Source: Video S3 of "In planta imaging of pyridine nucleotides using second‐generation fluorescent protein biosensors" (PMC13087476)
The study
The authors make Arabidopsis lines carrying mCherry-fused biosensors for NADPH (iNAP1, iNAP4) or NADH/NAD+ ratio (SoNar) in cytosol or plastid stroma, and image them in several tissues.

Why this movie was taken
To try the sensor in moving organelles. An Arabidopsis pollen tube grown in culture expresses mCherry-iNAP4, the lower-affinity NADPH sensor, targeted to plastids (TKTP transit peptide, LAT52 promoter). Spinning disk confocal, one image every 2 s for 5 min; printed clock 00:00 to 05:00 (min:s). Three stacked panels of the same field: top, 405 nm excitation, emission 520 nm (sensor, shown red); middle, 561 nm excitation, emission 610 nm (mCherry reference, shown green); bottom, 405/561 ratio in pseudocolour, black/blue low to red/white high, bar 0.00 to 0.27. A higher ratio means more NADPH. Scale bar 10 µm.

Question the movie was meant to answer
Where are the plastids over time, how, if at all, do they move, and what does their NADPH sensor ratio do?

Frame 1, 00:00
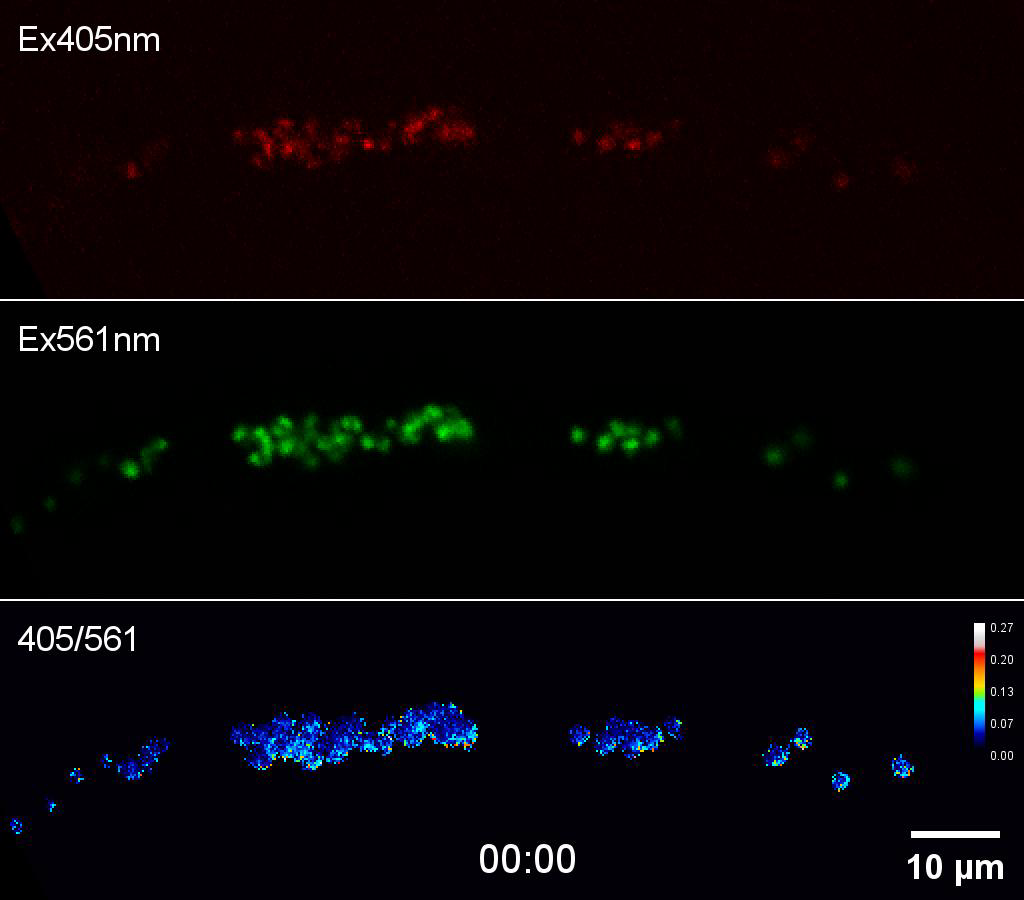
A pollen tube is a single fast-growing cell that carries the sperm cells to the ovule. Its plastids are non-photosynthetic; in growing Arabidopsis pollen tubes NADP-malic enzyme 4 is the major source of their NADPH, the oxidative pentose phosphate pathway adds some, and fatty acid synthesis is a main use [PMC9763403]. In pollen tubes generally, myosin carries organelles along actin bundles, and most larger organelles turn back near the subapical actin fringe [PMC6321563]. The experiment asks whether plastids travel this way here, and whether their NADPH changes with place or time.

At the start, mCherry marks plastids as discrete bodies of roughly 1–1.5 µm, strung unevenly along the tube. Many crowd into a stretch of about 27 µm; a smaller group lies about 11 µm away, and scattered single plastids extend beyond both. The plastid-poor gap might hold a vacuole or other large organelle, but nothing labels the cytoplasm or wall, so neither that nor the tip's position can be settled.

The sensor ratio is low everywhere, mostly below about 0.08. It averages about 0.045 in the crowd and 0.041 in the smaller group, 0.034 in the plastids beyond the crowd's far end and 0.053 in the dim singles past the smaller group. Uneven illumination, focus or background could produce this gradient as easily as NADPH. High pixels at plastid edges are probably noise plus a slight offset between the two images. Without calibration, this ratio gives no absolute NADPH concentration, and one frame cannot show movement.

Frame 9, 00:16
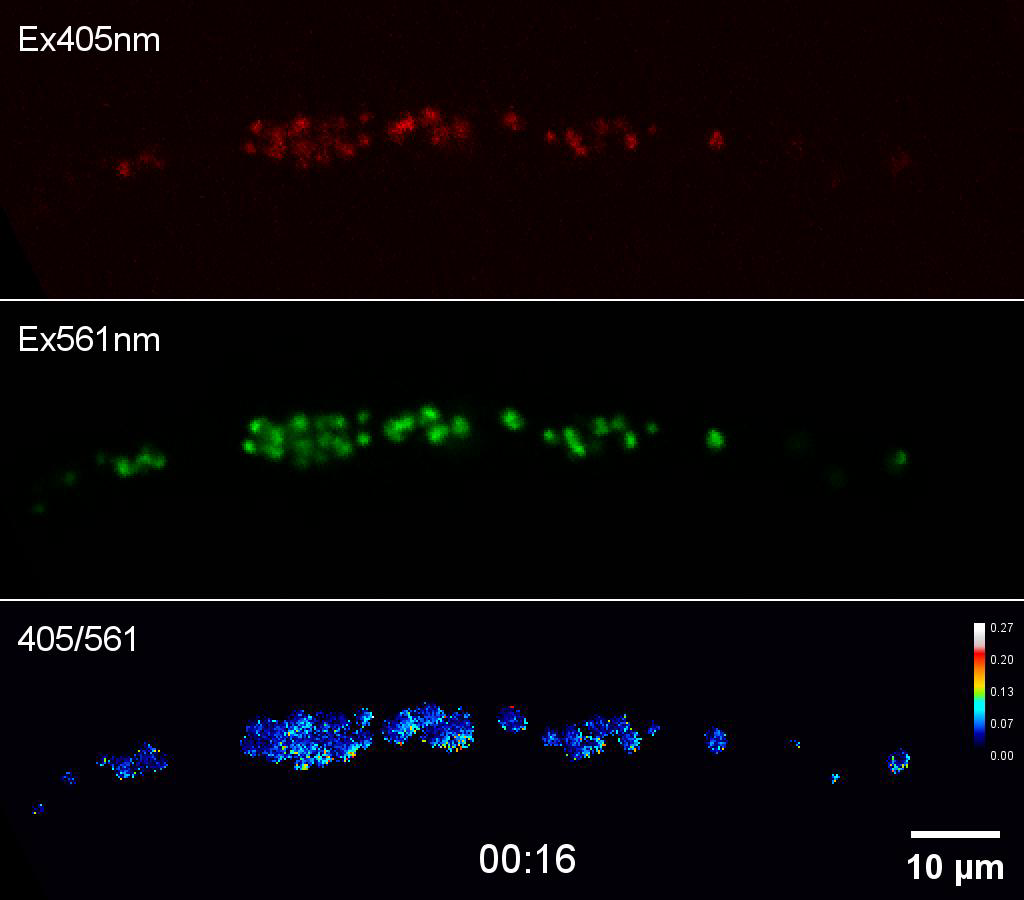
The plastids move individually rather than drifting as a block. Over 16 s, one solitary plastid beyond the smaller group travels about 6 µm toward it, covering roughly half that distance in the first 2 s (near 1.5 µm/s) and then creeping. Another plastid comes into focus at the near edge of the smaller group around 00:08 and enters the gap toward the crowded stretch at about 0.6 µm/s. The outermost plastid on that side moves out about 2 µm and back.

Crowded plastids mostly jostle in place, although their stretch separates into two subgroups. Such uneven, directed runs beside near-stationary neighbours argue against stage drift or tube growth and fit myosin pulling plastids along actin, probably with intermittent attachment; actin is not labelled. The gap is therefore passable, though a vacuole with cytoplasm around it remains possible.

The sensor ratio stays low in moving and resting plastids alike, so travel brings no detectable NADPH change. Several outlying plastids dim, probably by leaving the focal plane.

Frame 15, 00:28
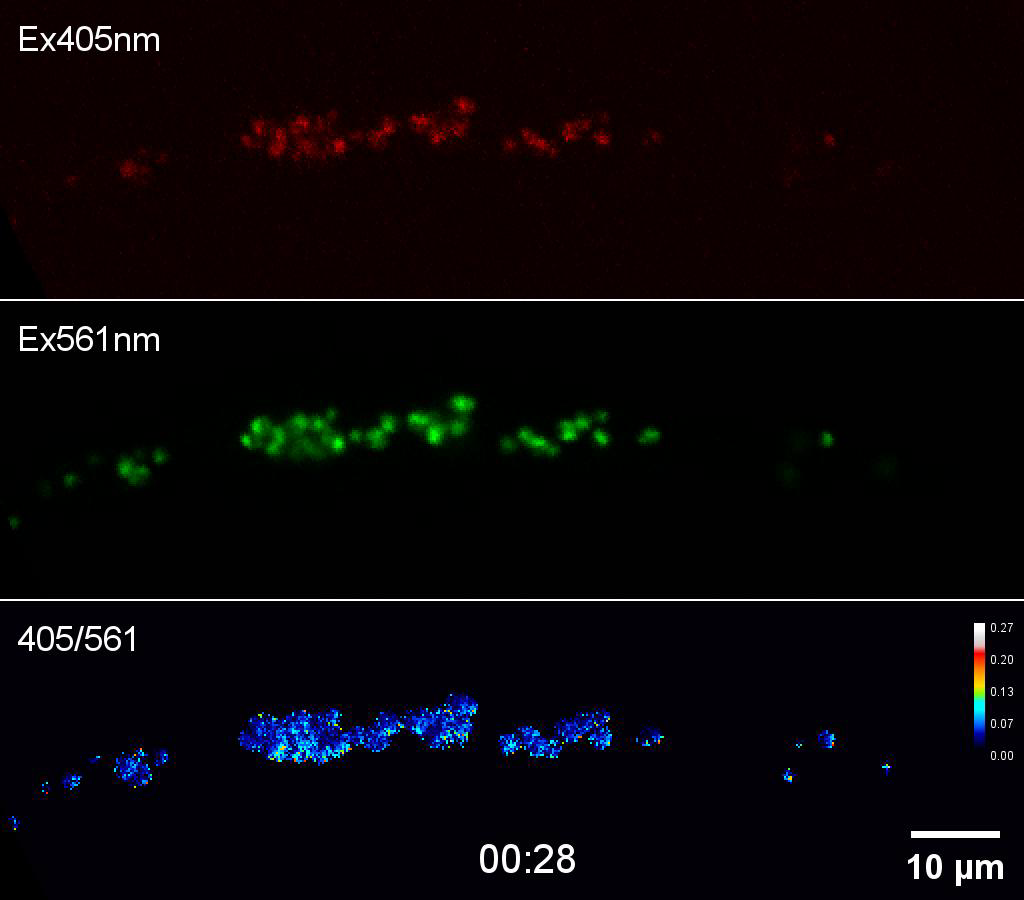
Plastids on the far side of the gap now stream one way, toward the crowded stretch. The plastid crossing the gap creeps at about 0.3 µm/s until 00:26, then covers roughly 2 µm in 2 s and joins the crowd's edge. Behind it the smaller group shifts 3–5 µm, largely keeping its formation, and the solitary plastid speeds up, travelling about 7 µm overall. At the opposite end the outermost plastid creeps the same way along the tube, but there it leads away from the crowd, so this is not simple attraction to it.

The dense part of the crowd barely moves, which again rules out drift. Shared direction with differing speeds suits myosin transport along similarly oriented actin, perhaps with neighbours carried by streaming cytoplasm. Whether this is tipward remains unknown. The gap has shrunk to about 3 µm, weakening the idea of a fixed vacuole there.

The iNAP4 ratio stays low and noisy in the travelling plastids and in the one that joined the crowd, so I see no NADPH change with movement.

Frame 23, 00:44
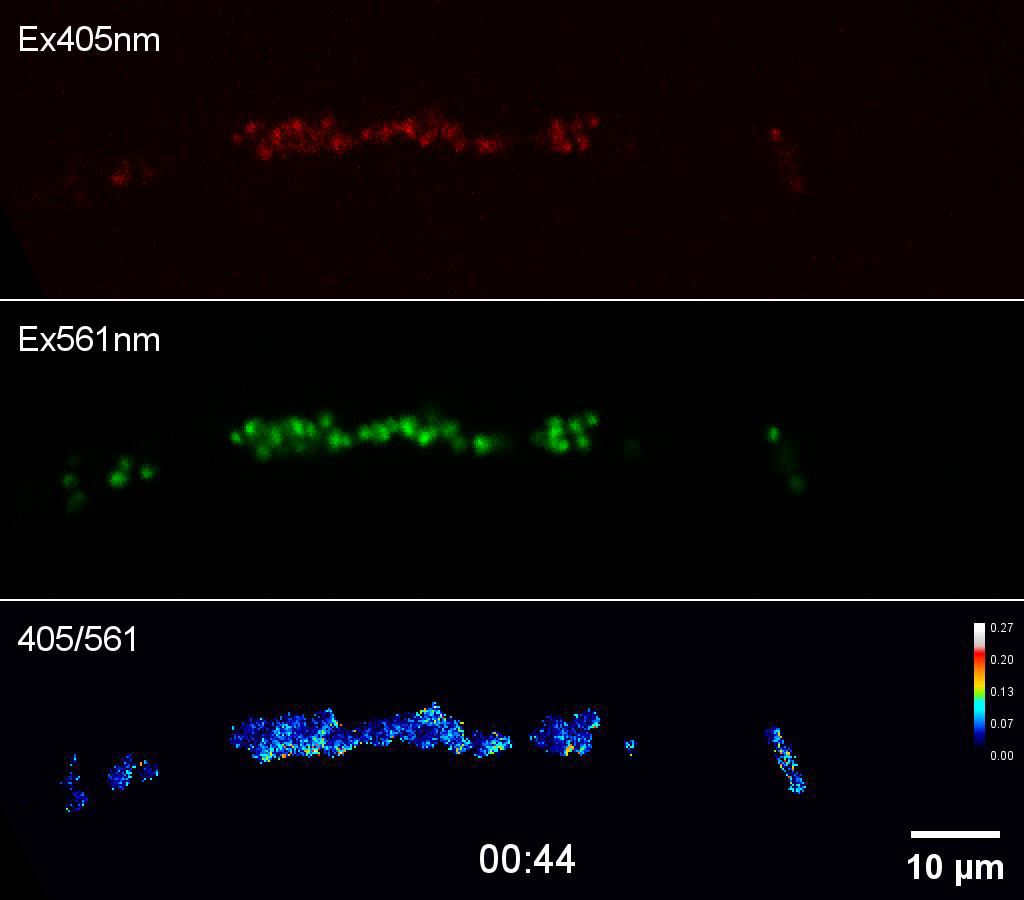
The plastids keep streaming in the same direction, and the gap beside the crowd is now gone. Between 00:30 and 00:34 the former solitary plastid covers about 3 µm and joins the smaller group. That group then splits: its leading half creeps at roughly 0.2 µm/s into the crowd's edge, its trailing half lags, and a gap of about 2.5 µm opens between them. A fixed vacuole in the old gap is therefore unlikely; the spacing probably reflects plastids engaging and releasing actin at different times.

Farther back, another plastid advances about 6 µm, nearly half of it in one 2 s step. Past the crowd, one plastid leaves a loose cluster and moves about 5 µm onward. The dense part shifts only about 1 µm, perhaps because its plastids are tethered or obstructed.

The iNAP4 ratio stays low in joining, departing and stalled plastids. Higher pixels in the faint rear plastids are probably noise, not NADPH.

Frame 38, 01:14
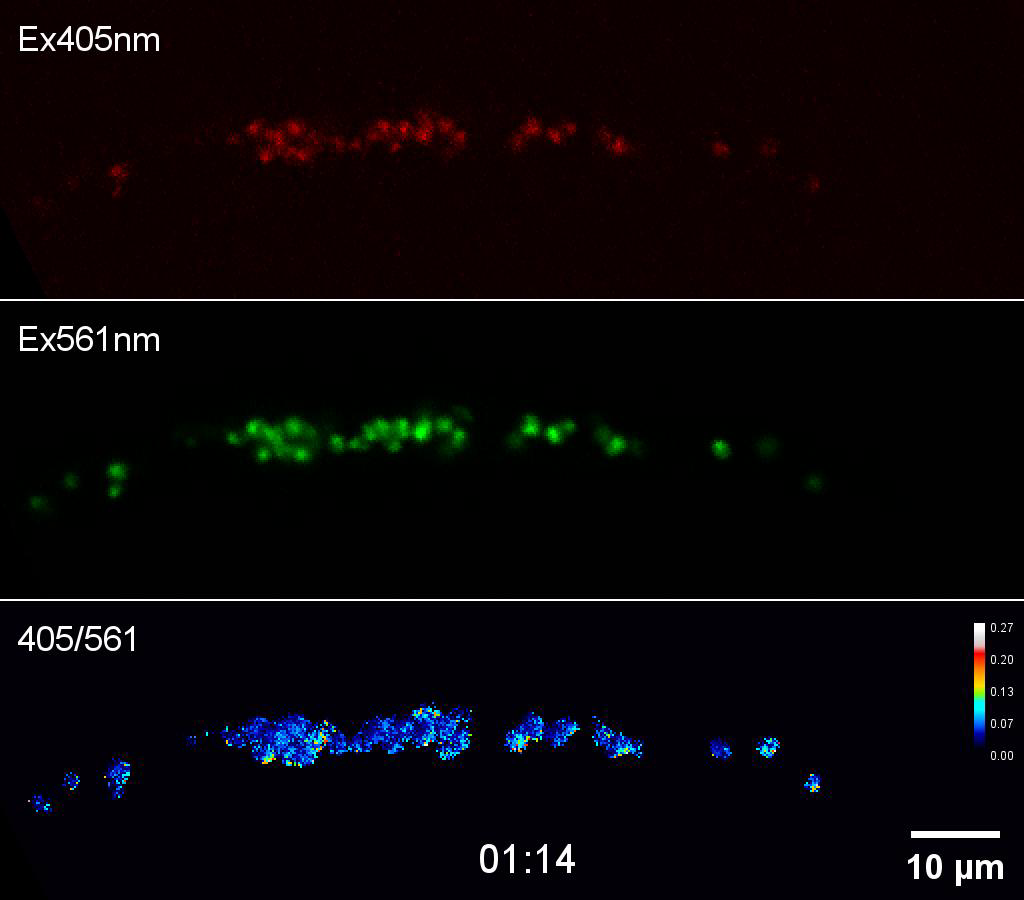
Plastids keep entering the crowd from behind in stop-and-go fashion, but a first plastid now runs the other way. Between 00:44 and 00:48 a dim plastid, first seen just behind the former smaller group, covers about 10 µm away from the crowd near 2.5 µm/s, and by 00:50 it merges with the plastids farther back. Transport on this side is therefore not strictly one-way. Meanwhile the smaller group stretches into a loose chain. Its front plastid crosses the narrow gap at 0.5–0.6 µm/s and joins the crowd by 01:00; the others creep near 0.1 µm/s, and a gap of about 4 µm reopens, probably from unequal plastid speeds rather than a barrier.

Farther back, two neighbouring plastids stay nearly still until about 01:00. One then runs at roughly 1 µm/s and probably reaches the chain's rear by 01:14, while the other moves about 4 µm and stops again. This switching suits intermittent myosin engagement with actin better than uniform streaming. Beyond the crowd, outlying plastids mostly creep farther outward.

The iNAP4 ratio stays low in running, stalled and newly joined plastids alike, with no detectable NADPH change. Differences among dim solitary plastids are within noise.

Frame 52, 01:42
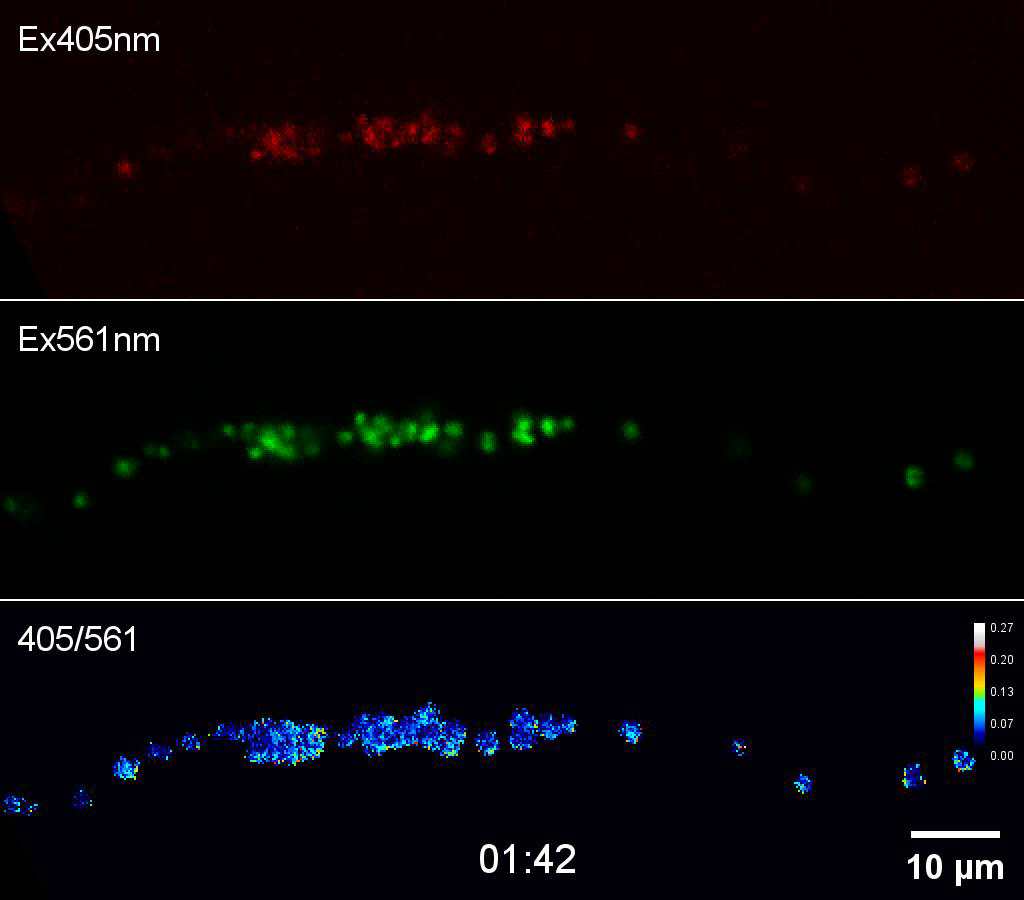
Plastids now travel in both directions along the tube at once, so the earlier, mostly one-way streaming was only a phase. From the chain's rear, one bright plastid runs toward the crowd at about 1 µm/s, passes its nearly stationary chain neighbours and reaches the crowd's edge by 01:32. Meanwhile another plastid emerges just behind the chain at about 01:14 and runs the opposite way. Around 01:20 it meets the plastid that had stopped farther back, and both then move outward, so their identities blur there. One of the two runs on, ending about 35 µm from the chain's rear by 01:42, which is about 1.3 µm/s if it is a single plastid. The other pauses beside a stationary dim plastid from about 01:26, then moves about 9 µm away from the crowd in 4 s, over 2 µm/s.

Overtaking and opposed runs rule out uniform flow or drift; they fit myosin transport on oppositely oriented actin cables. Pollen tubes commonly have opposing cortical and central lanes, but neither is resolved here. Past the crowd, a paired outlier separates, one plastid moving about 4 µm outward.

The iNAP4 ratio stays low in both directions of travel and at rest, giving no sign that NADPH changes with transport.

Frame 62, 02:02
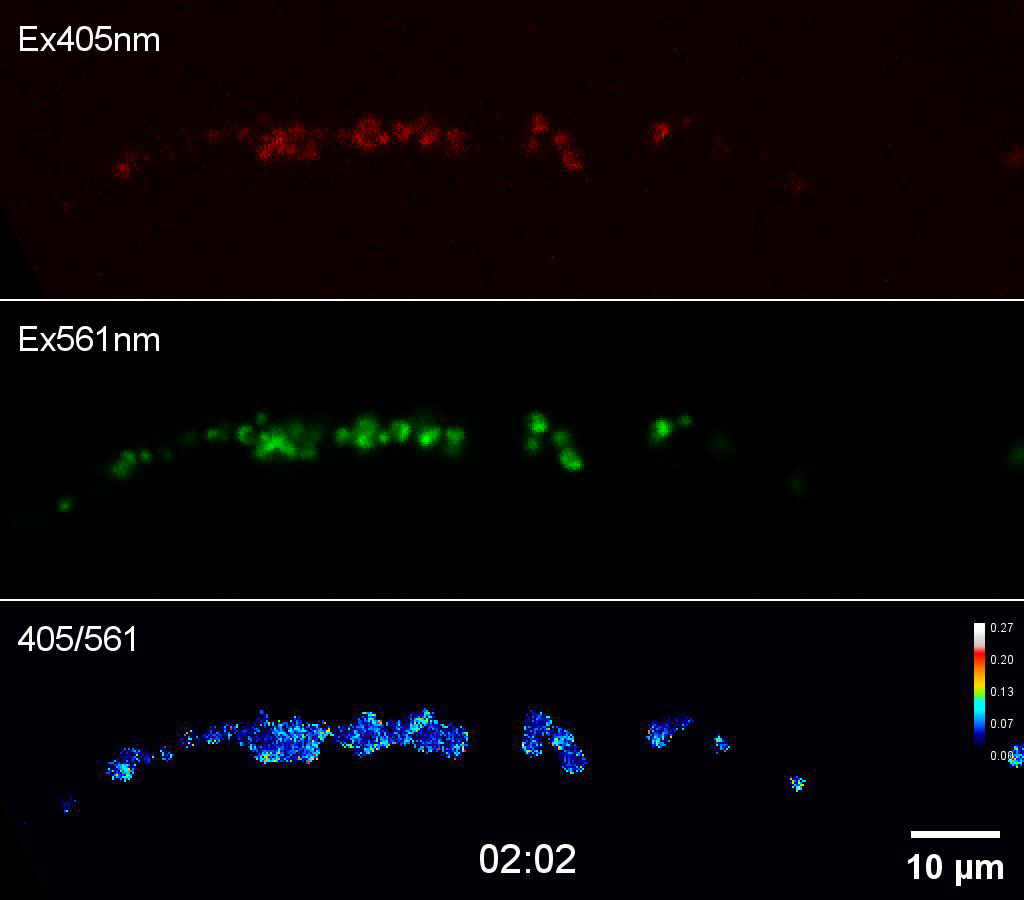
Plastids that had been entering the crowd now leave it behind: on the chain side, transport has largely reversed. A close pair travels about 13 µm away from the crowd in 20 s, near 0.65 µm/s, and catches up with a slower solitary plastid; their identities then blur. A bright plastid separates from its neighbour, runs about 4 µm by 01:46, then nearly stops. Others retreat at roughly 0.25 µm/s or less, widening the gap to about 7 µm. The farthest plastids also move outward, leaving the field or the focal plane.

The dense crowd barely shifts, and at its other end plastids creep about 2 µm in the opposite direction, so neither drift nor tube growth explains this. Retreating plastids probably switched to actin of opposite polarity; lateral spreading within the chain fits a change of track, though this is unproven.

The iNAP4 ratio stays low through runs, pauses and reversal. A brief rise in one chain plastid near 01:56 does not persist, so is probably noise.

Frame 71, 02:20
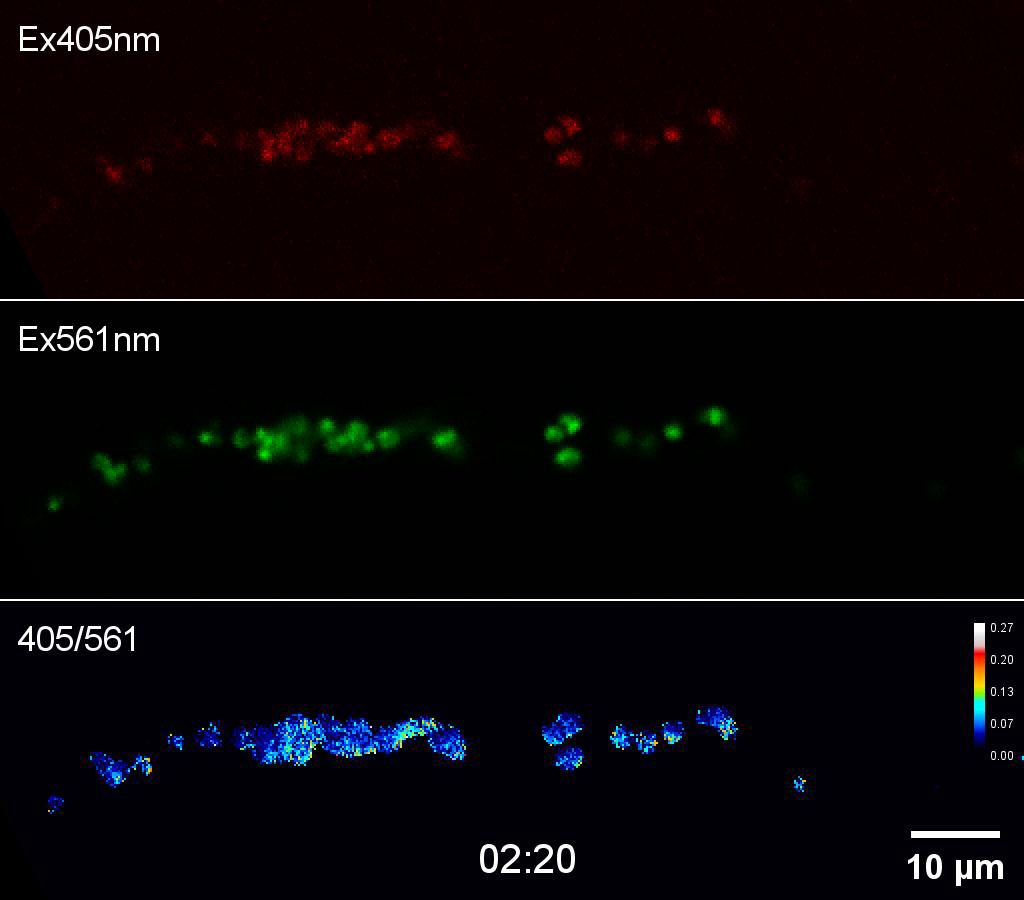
Transport away from the crowd continues and now pulls in the crowd's own edge plastid. Starting near 02:04, this plastid crosses the gap at about 0.75 µm/s, slows after 02:16 and settles beside a chain plastid that is itself creeping outward. Its departure widens the gap to about 9 µm, and its crossing shows again that nothing blocks the way.

Farther out, a bright plastid advances about 5 µm, then almost stalls by 02:12. A companion appears to turn back toward the chain and pass an outgoing plastid near 02:16, though the two overlap there and their identities are inferred. Opposed movement within a few micrometres again suits myosin on oppositely oriented actin. Inside the crowd, some plastids shift about 1 µm the other way and close the split between its subgroups.

The ratio stays low in the departing, stalled and returning plastids. A slightly higher arc persists from 02:12 near the crowd's edge, but mCherry is faint there, so it probably reflects out-of-focus signal or background rather than NADPH.

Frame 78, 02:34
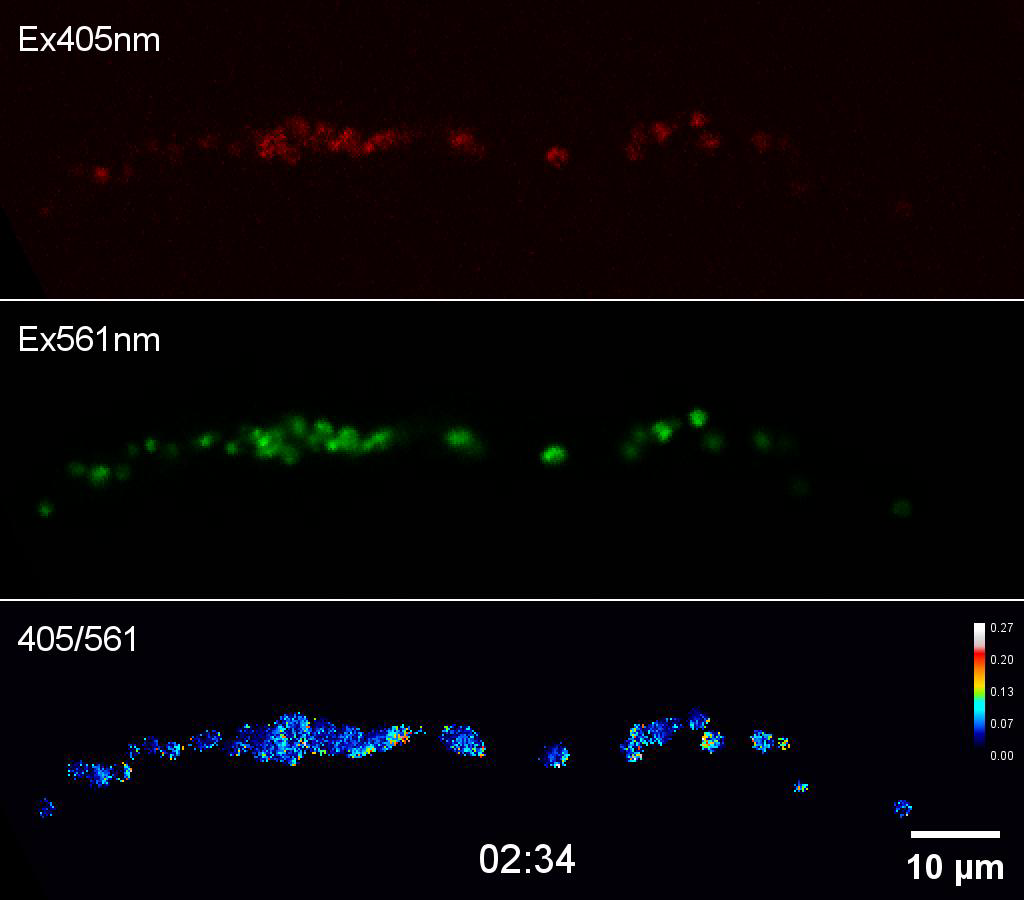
Neighbouring plastids in the departing trio now take different paths, so transport is set plastid by plastid. Two continue away from the crowd while the third slips back about 1.5 µm and stalls alone. One outgoing plastid covers about 10 µm at 0.7 µm/s. The other probably overtakes it and covers up to 18 µm, near 1.3 µm/s, though dim plastids overlap its route and its identity is inferred.

Ahead, another plastid seems to run about 10 µm past a bright plastid that is nearly stopped, while the farthest one creeps about 4 µm back toward the crowd. Such divergence suits myosin engaging differently oriented actin, with pauses on release. The crowd's new edge plastid separates by about 1.5 µm; the dense core stays put, and plastids at its other end spread 1–3 µm outward.

The iNAP4 ratio stays low in fast, stalled and returning plastids. The higher arc has shrunk to a patch at the crowd's faint edge, still more consistent with weak signal than with local NADPH.

